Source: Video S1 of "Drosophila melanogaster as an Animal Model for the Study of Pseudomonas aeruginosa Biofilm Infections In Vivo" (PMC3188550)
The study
The authors feed the bacterium Pseudomonas aeruginosa to adult male Drosophila melanogaster (Canton S, 1–3 days old), dissect out the crop (the food storage organ, where most bacteria are found at 24 h), and examine the bacteria and the host's response to them.

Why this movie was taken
It accompanies the high-magnification still images of bacteria in dissected crops. It shows a crop from an infected fly on an inverted epifluorescence microscope, as a single greyscale panel. The strain is probably wild-type PAO1. The caption does not state the fluorescent signal: it is probably DAPI, which labels DNA in bacteria, in fly nuclei and outside cells, but it could be mCherry, a membrane-anchored lipoprotein made by the bacteria from plasmid pCHAP6656. The crop tissue itself is also autofluorescent in red and green. The related stills used a 100x objective. The time after infection is probably 24 h. Frame interval, playback speed and scale are not given; there is no clock or scale bar.

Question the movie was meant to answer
How are the bacteria arranged inside the crop, and how do they behave relative to the crop tissue over time?

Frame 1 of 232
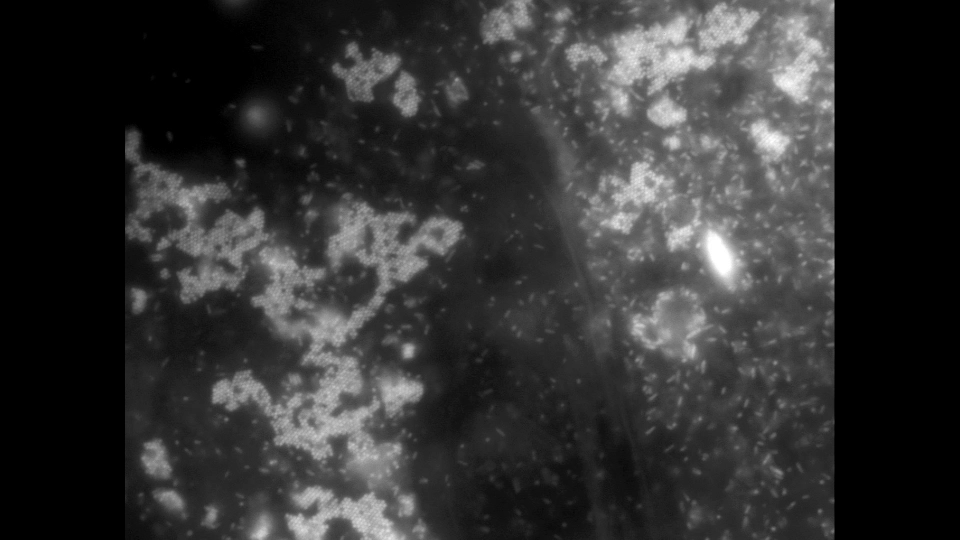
The crop is a muscular, cuticle-lined sac that branches off the fly's foregut, stores liquid food and passes it to the midgut by contraction. Swallowed *P. aeruginosa* therefore meets a nutrient-rich lumen that is periodically churned and emptied. A motile rod can swim there with its polar flagellum, or attach by flagellum, pili and secreted matrix and grow into a biofilm that resists being flushed out. The movie can test which cells are held in place and whether they move with the wall or independently of it.

The bacteria are already in two states. Many have assembled into branching, single-layer-like patches, where tightly packed, nearly hexagonal dots are probably rods seen end-on, standing side by side with one pole toward a surface. The dots are about as wide as the single rods, which supports this, although packed round cells cannot be excluded. Other rods lie singly, side-on or tilted, and are denser on one side of a long crease, probably a fold of the crop wall. Some also ring a rounded body there, perhaps a host cell or food particle. The bright spindle could be a fly nucleus if the signal is DAPI. One frame cannot show attachment, swimming or matrix.

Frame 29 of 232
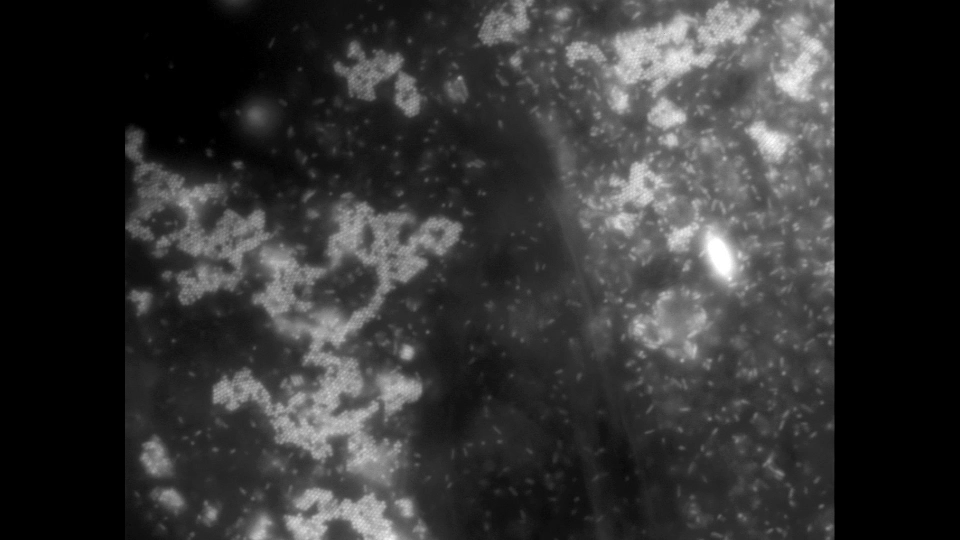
The two states now separate by how long cells keep their place: the packed bacteria stay put while the single rods around them are replaced piecemeal. Each large patch keeps its outline, its gaps and its dot lattice, and its position relative to the crease and the bright spindle. The patches probably resist displacement because their cells are bound to each other and to the wall, perhaps by matrix, though no matrix is visible. This stretch adds only four new pictures, each held unchanged for seven frames, so stillness within a hold says nothing about the bacteria.

The crop wall makes no contraction large enough to carry the patches, so the rods move independently of the tissue. The first picture change leaves few rods in place. At later ones, about four in ten rod positions in the spindle-side field are still occupied, against about one in ten by chance. Many single rods therefore linger, perhaps loosely attached, while others leave. Free-swimming PAO1 averages about 24 µm/s elsewhere [PMC7820011], so lingering rods are probably not swimming freely, unless the unknown interval is very short. The movers show no shared drift; swimming, Brownian motion or twitching could each do this. Rods around the rounded body stay with it, suggesting attachment there too.

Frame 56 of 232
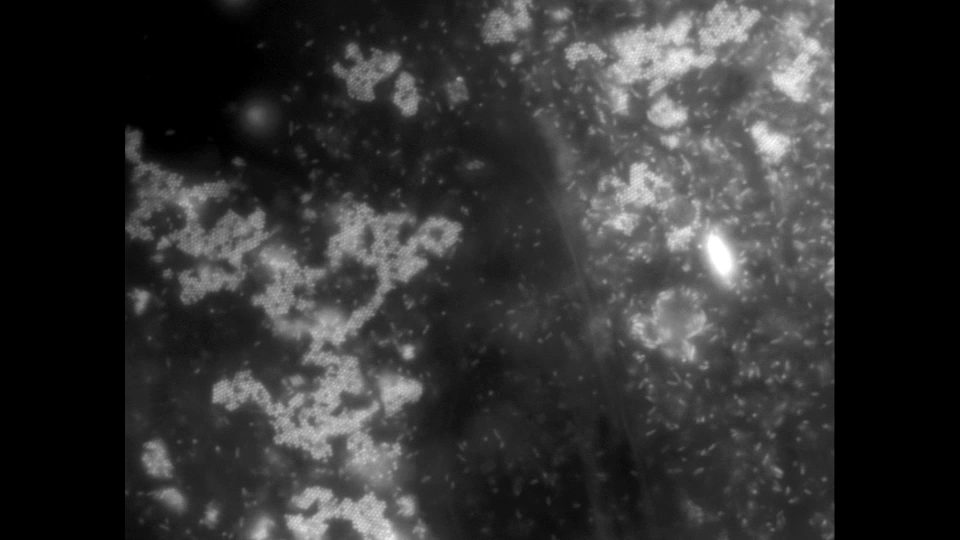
The bacterial community keeps its division into held and replaced cells. The patches retain their branches, gaps and dot lattice, so their members are neither swimming off nor visibly changing neighbours. Between them, 40 to 50% of single-rod positions in the spindle-side field carry over from one picture to the next, so turnover is gradual and incomplete. No common drift or wall contraction accounts for it, and swimming is not separated from Brownian motion.

Held rods also include small groups on rounded objects. A second, smaller and darker disc beside the spindle is clear, with rods beaded along part of its edge in successive pictures, while the larger body keeps its fringe. Such bodies, perhaps food particles or host cells, probably offer surfaces for attachment, which could explain why some single rods linger.

The absence of patch growth does not mean these cells are inactive: the elapsed time is unknown, and rods standing on end could lengthen along the viewing axis without widening the patch.

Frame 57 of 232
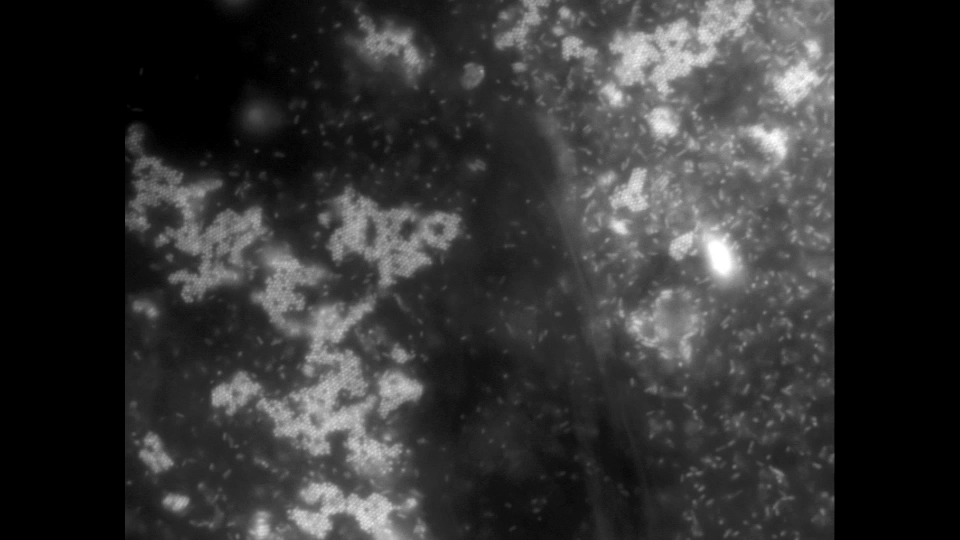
The packed communities are abruptly reorganised relative to the crop wall. The crease, the spindle and the fringed round body stay in place, ruling out a simple shift of the whole tissue. Meanwhile, the narrow bridge joining two large patches is broken, with single rods now in the gap. The pair of patches near the dark margin is replaced by one differently shaped, partly blurred cluster, the branched cluster near the spindle is smaller, and the disc beside it loses its clear beaded edge. Yet the ring-shaped lobe and much of the dot lattice survive, so cohesion between neighbours seems stronger locally than across thin necks.

The single rods are replaced almost completely at the same instant: their positions match the previous picture little better than chance, whereas four or five in ten matched just before. Held and mobile cells changing together points to a pause or cut in recording, or to a picture shown out of order, so the true speed is unknown. Cell detachment, fluid shear, drifting pieces or attachment of new cells could explain the patch changes, and a small depth change probably contributes to the blur.

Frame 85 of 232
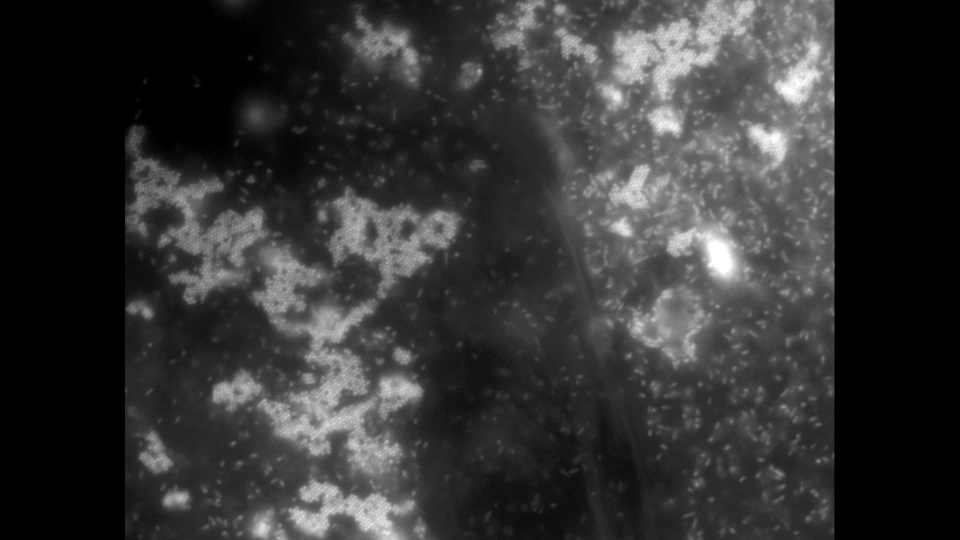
The packed communities are mostly stable but remodel at their thin edges. The large patches keep their outlines and dot lattice, including the ring-shaped lobe. At the broken bridge, the stub on one side extends into the gap as a small knob of dots over successive pictures, and the cluster near the spindle, now Y-shaped, extends its looser side arm. Cells may be arriving, tilting upright or coming into focus at these edges. The change occurs in a few places while the neighbouring lattice keeps its sharpness, which argues against focus alone. No single rod can be followed into place.

The single rods turn over faster than the patches, but not completely: three or four in ten positions in the spindle-side field carry over between pictures. They show no shared drift, and the crease, spindle and round body stay put. Wall contraction is therefore not moving them; swimming and Brownian motion both remain possible.

Parts of some patches stay blurred, so the communities probably follow an uneven surface or overlap in depth.

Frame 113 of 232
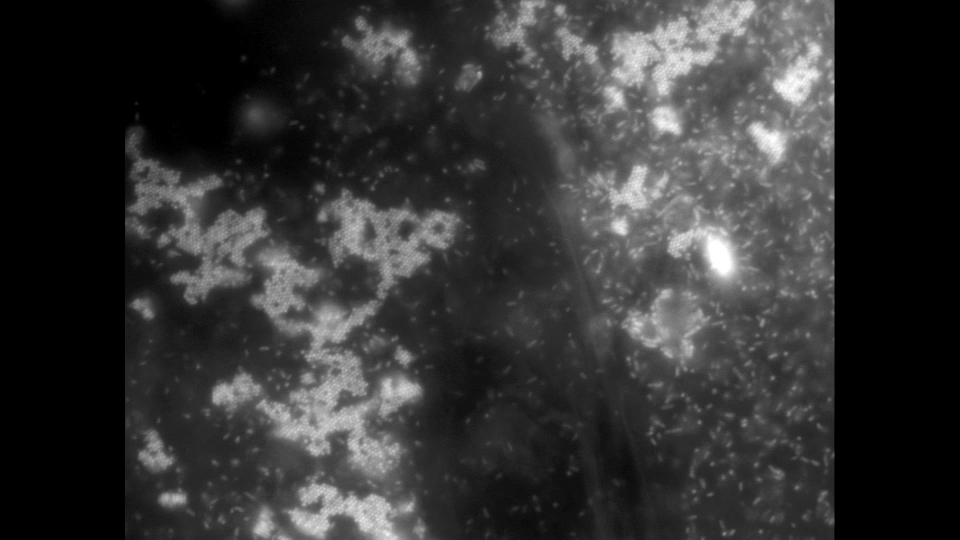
The packed communities keep closing the broken bridge. The knob on one stub and the tip of the other approach until about one cell width separates them, while the large patches hold their gaps and dot lattice. The side arm of the Y-shaped cluster also becomes broader and more clearly dotted. Stepwise change over several pictures fits cells being added or righting themselves at an edge, although no rod is followed into place and a depth change may help.

The single rods are less mobile here than before: about four to six in ten positions in the spindle-side field carry over between pictures. The crease and spindle stay in place and there is no general drift.

More of the attached population is visible. Rods fringe the spindle, many pointing outward, as expected if they hold on by one pole. Beside it, a rounded body gains a curved, bright rim over successive pictures, probably the disc noted earlier; the rim could be rods lying end to end or the body's own edge. Elongated rods also splay from the flank of the Y-shaped cluster, supporting the view that the dots are rods seen end-on. Because these details emerge around fixed objects, a small focus change may contribute as well as new arrivals.

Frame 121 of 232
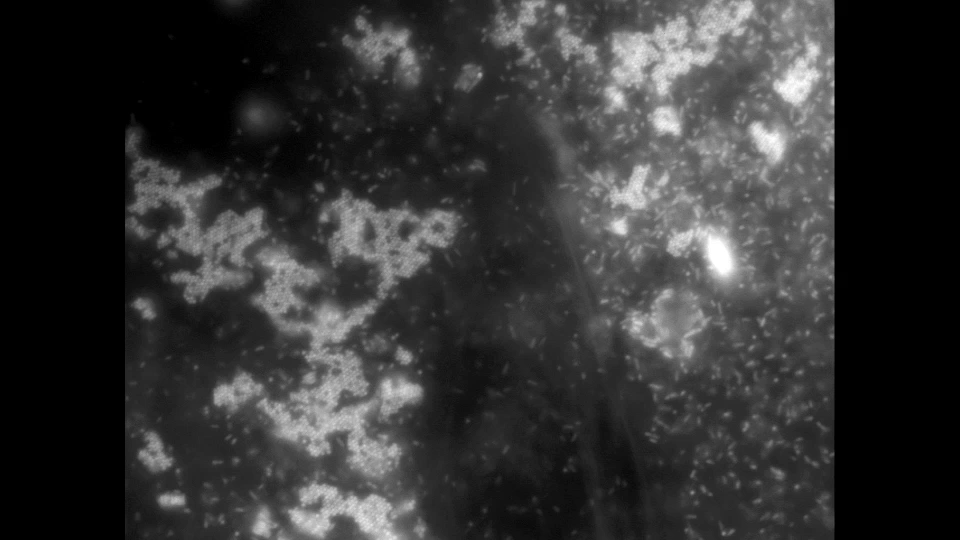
The broken bridge is now almost, perhaps fully, rejoined, as the two stubs meet across a thin waist. The large patches keep their branches, gaps and dot lattice, so remodelling is again confined to narrow places. Only one new picture falls in this stretch, and it continues the slow trend rather than starting a new one.

The single rods are a mixture: about four or five in ten positions in the spindle-side field are still occupied after the picture changes, while the rest are vacated without common drift. The crease and spindle stay put, so the crop wall is not carrying them. Rods that linger may be loosely attached to the wall or to unseen particles, an intermediate state between free movement and packing, but none is seen joining a patch.

The curved rim on the disc beside the spindle now looks more like short, separate rods while the neighbouring lattice stays sharp. This favours rods lying along the disc over a fixed edge, though a slight depth change could also explain it.

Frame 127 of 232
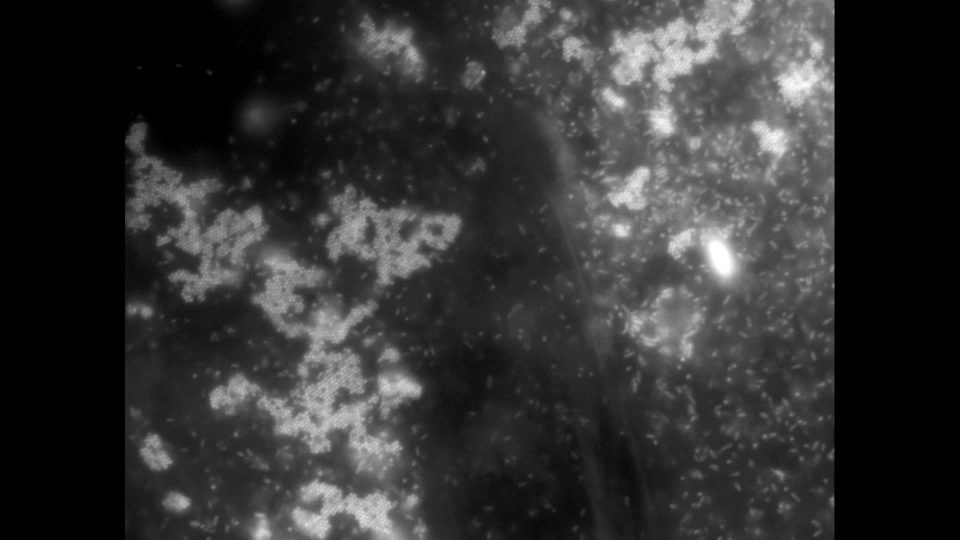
The packed communities change abruptly again, and the smaller ones change most, while the crease, spindle and fringed round body stay in place. The Y-shaped cluster loses its side arm and becomes a blunter wedge, compact clusters near it take new outlines or orientations, and the lattice beside the spindle is now separated from it. The large patches keep most of their branches, dot lattice and ring-shaped lobe, but the thin neck that had been closing is open again.

The rods between patches are replaced in the same step, with positions matching the previous picture little better than chance. Gradual closure undone in one step, together with this complete turnover, is best read as a break in the sequence of pictures and not as sudden biological remodelling. The large patches resemble those at frame 57 more closely than those just before the break, so the pictures may not be in chronological order. The difference still shows where the community is least stable: small clusters and narrow necks have fewer neighbour and wall contacts, which probably makes them easier to gain or lose. No rod is seen leaving or joining.

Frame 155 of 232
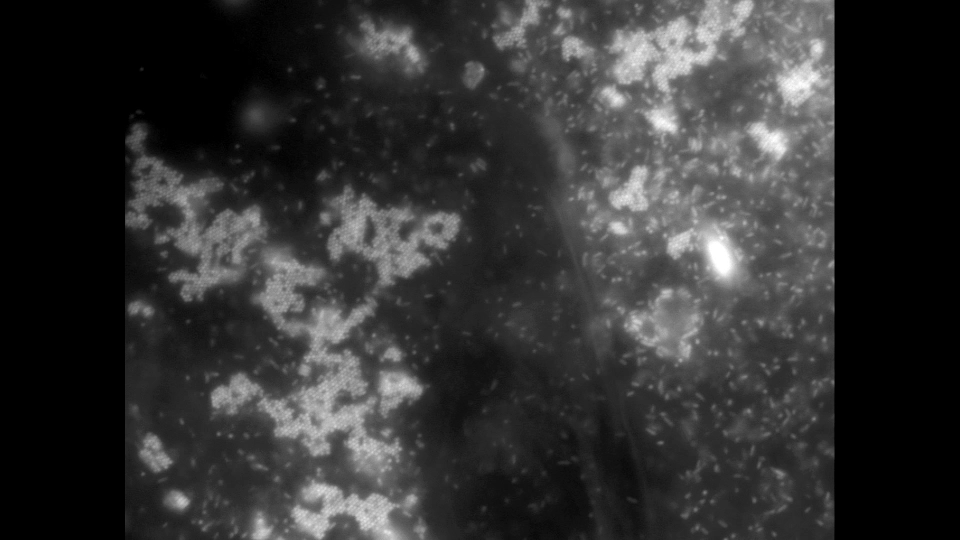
The packed communities hold most of their arrangement while a few edges change slowly. The large patches, including the ring-shaped lobe, keep their shapes and lattices and the neck between two of them stays open. The wedge-like cluster gradually approaches a blunt Y, and its lattice becomes clearer. Farther along the crop wall, the compact cluster's trailing strand gives way to a loose arc of rods around a dark, rounded area. These changes proceed over several pictures, unlike the preceding jump, so cells may be shifting, tilting or attaching there.

Single rods turn over without common drift, but four to six in ten positions in the spindle-side field carry over between pictures, so many are held for at least one interval. The crop wall and spindle stay put. Swimming and Brownian motion remain unseparated.

The compact clusters probably have depth, with an orderly packed core and a looser fringe. Some look smoother as their fringe fades while neighbouring lattices sharpen, which favours a small focus shift over shedding. No rod is clearly seen leaving or joining a patch.

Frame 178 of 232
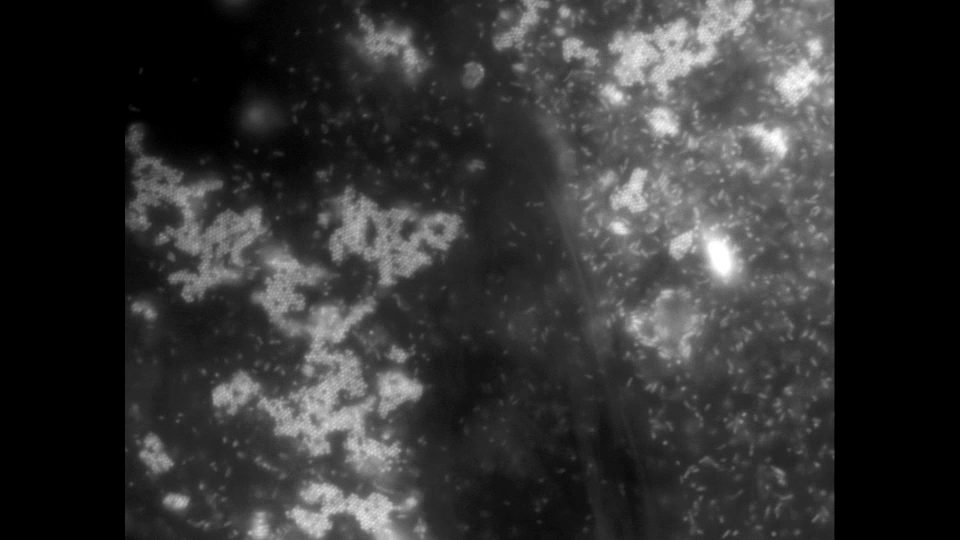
The community arrives at the arrangement already seen at frame 57. The large patches, the blunt Y-shaped cluster and the open neck match that earlier picture, and even the single rods do: about half their positions coincide, as they do between consecutive pictures. Mobile cells could hardly return to such a pattern by chance, so frame 57 was taken next to this picture and the movie is not in time order. The present stretch and the one that began at frame 57 therefore form one slow, continuous record of remodelling, broken only by the playback order.

Within this stretch, the large patches keep their branches, ring-shaped lobe and dot lattice, and the spindle and crease stay put. In the spindle-side field, three to five in ten single-rod positions carry over between pictures.

Attached rods also seem to organise around curved surfaces. The compact cluster farther along the crop wall from the spindle now caps a dark, rounded area, with a looser arc of rods along its opposite side. An open arc of rods beyond the fringed body also persists in successive pictures, suggesting that some side-on rods are held, perhaps on an unseen particle or host cell. The Y-shaped cluster's lattice becomes clearer, which fits a small depth change or tilting cells. No rod is clearly seen joining.

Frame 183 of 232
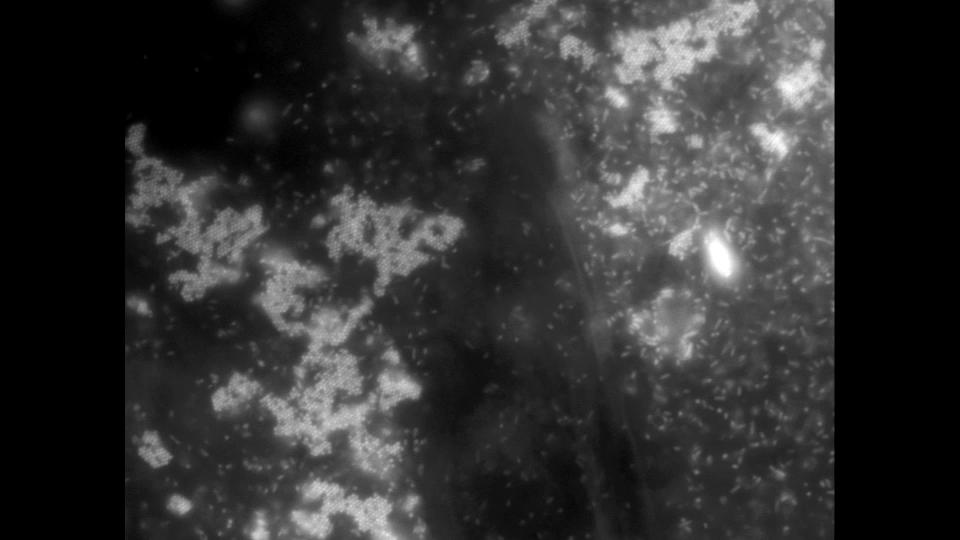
The packed communities abruptly change again, while the crease, spindle and fringed round body stay put, and nearly all the single rods are replaced in the same step. This is therefore another break in the picture sequence, not a burst of remodelling. The blunt Y-shaped cluster becomes a slanted bar, blurred enough to suggest that it is tilted or out of focus, and the cap loses the arc of rods opposite it, trailing a thin strand instead. The large patch with the ring-shaped lobe keeps its overall form, but an elongated gap narrows and a short spur appears at its lower end, beside the open neck. Cells have therefore probably been gained, lost or shifted locally over an unknown time.

A small, block-like lattice appears between clusters, and a curved strand extends from the patch beside the spindle. End-to-end attachment, rods lining a rounded surface or an elongated cell could form that strand.

The arc beyond the fringed body has also disappeared, so any holding there was temporary. Before the break no new picture appears, so apparent stillness of the single rods there is a repeated picture and carries no information about their motion.

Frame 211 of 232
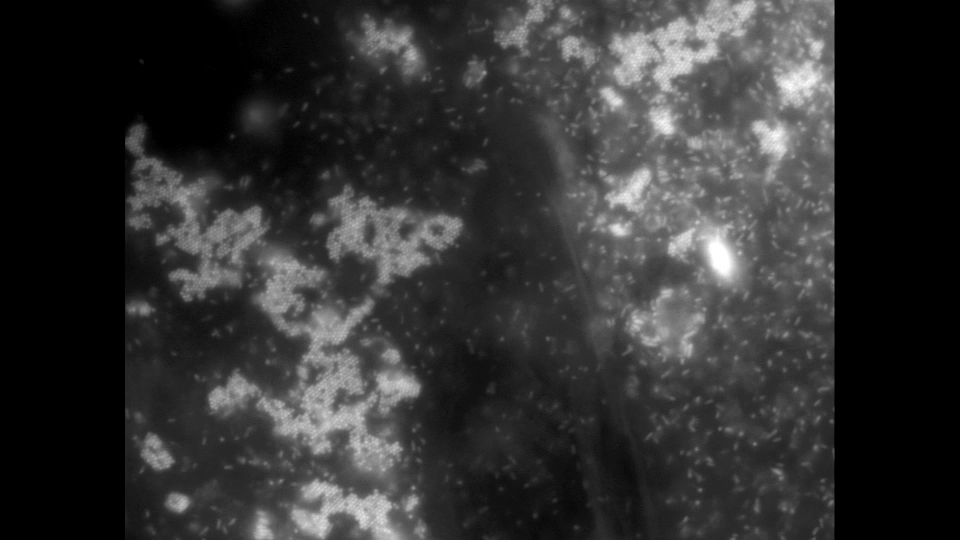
The packed communities mostly hold the arrangement left by the last break, with slow change at their edges. The large patches keep their ring-shaped lobe and dot lattice, and the spindle, crease and fringed body stay put. The spur beside the open neck fades back, and the slanted bar gradually broadens at its lower end. Farther along the wall, a cluster's thin trailing strand gives way to a broader tail. Loosely held rods may be pivoting, tilting or accumulating at these places, but a depth change could contribute and no rod is clearly seen joining.

The single rods turn over most at the first change of picture, when about a quarter of positions in the spindle-side field carry over, then more slowly, at four or five in ten. They share no drift; swimming or Brownian motion could do this, while the lingering rods are probably loosely held.

The curved strand beside the spindle now looks like rods lining a rounded body. It breaks into beads and fades along the same faint disc, which makes my suggestion of one elongated cell unlikely. The disc may be a food particle or host cell.

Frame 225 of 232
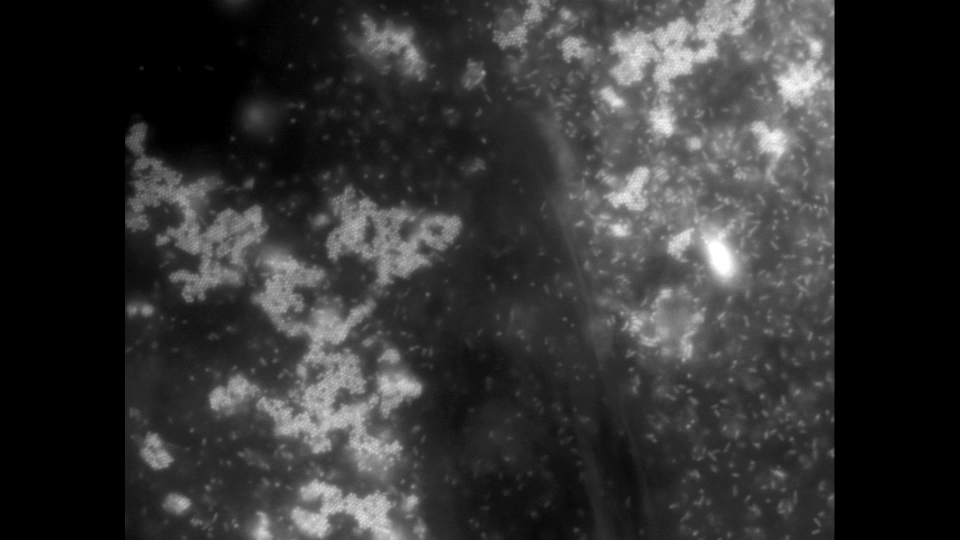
The community now reaches the arrangement seen at frame 127. The slanted bar has become the blunter wedge with a clear dot lattice, the far cluster's tail has its earlier form, and the large patches match. About half of the single-rod positions match too, as in consecutive pictures. Frame 127 was therefore taken next to this last picture, so the stretch beginning at frame 183 joins onto the one beginning at frame 127, and the jumps between them in playback are not biological events.

The packed patches stay locked in place, with their branches, ring-shaped lobe and dot lattice intact, and the spindle, crease and fringed body stay put, so neither wall contraction nor general flow is carrying the bacteria. About four or five in ten single-rod positions in the spindle-side field carry over between the last pictures. The rest turn over: a box-like group beside the spindle is present in one picture and gone from the next, so nothing shows how long it was held.

The bar's change of shape is spread over several pictures, which fits cells tilting upright or being added, with a small focus change possible. No rod is clearly seen joining or leaving a patch.

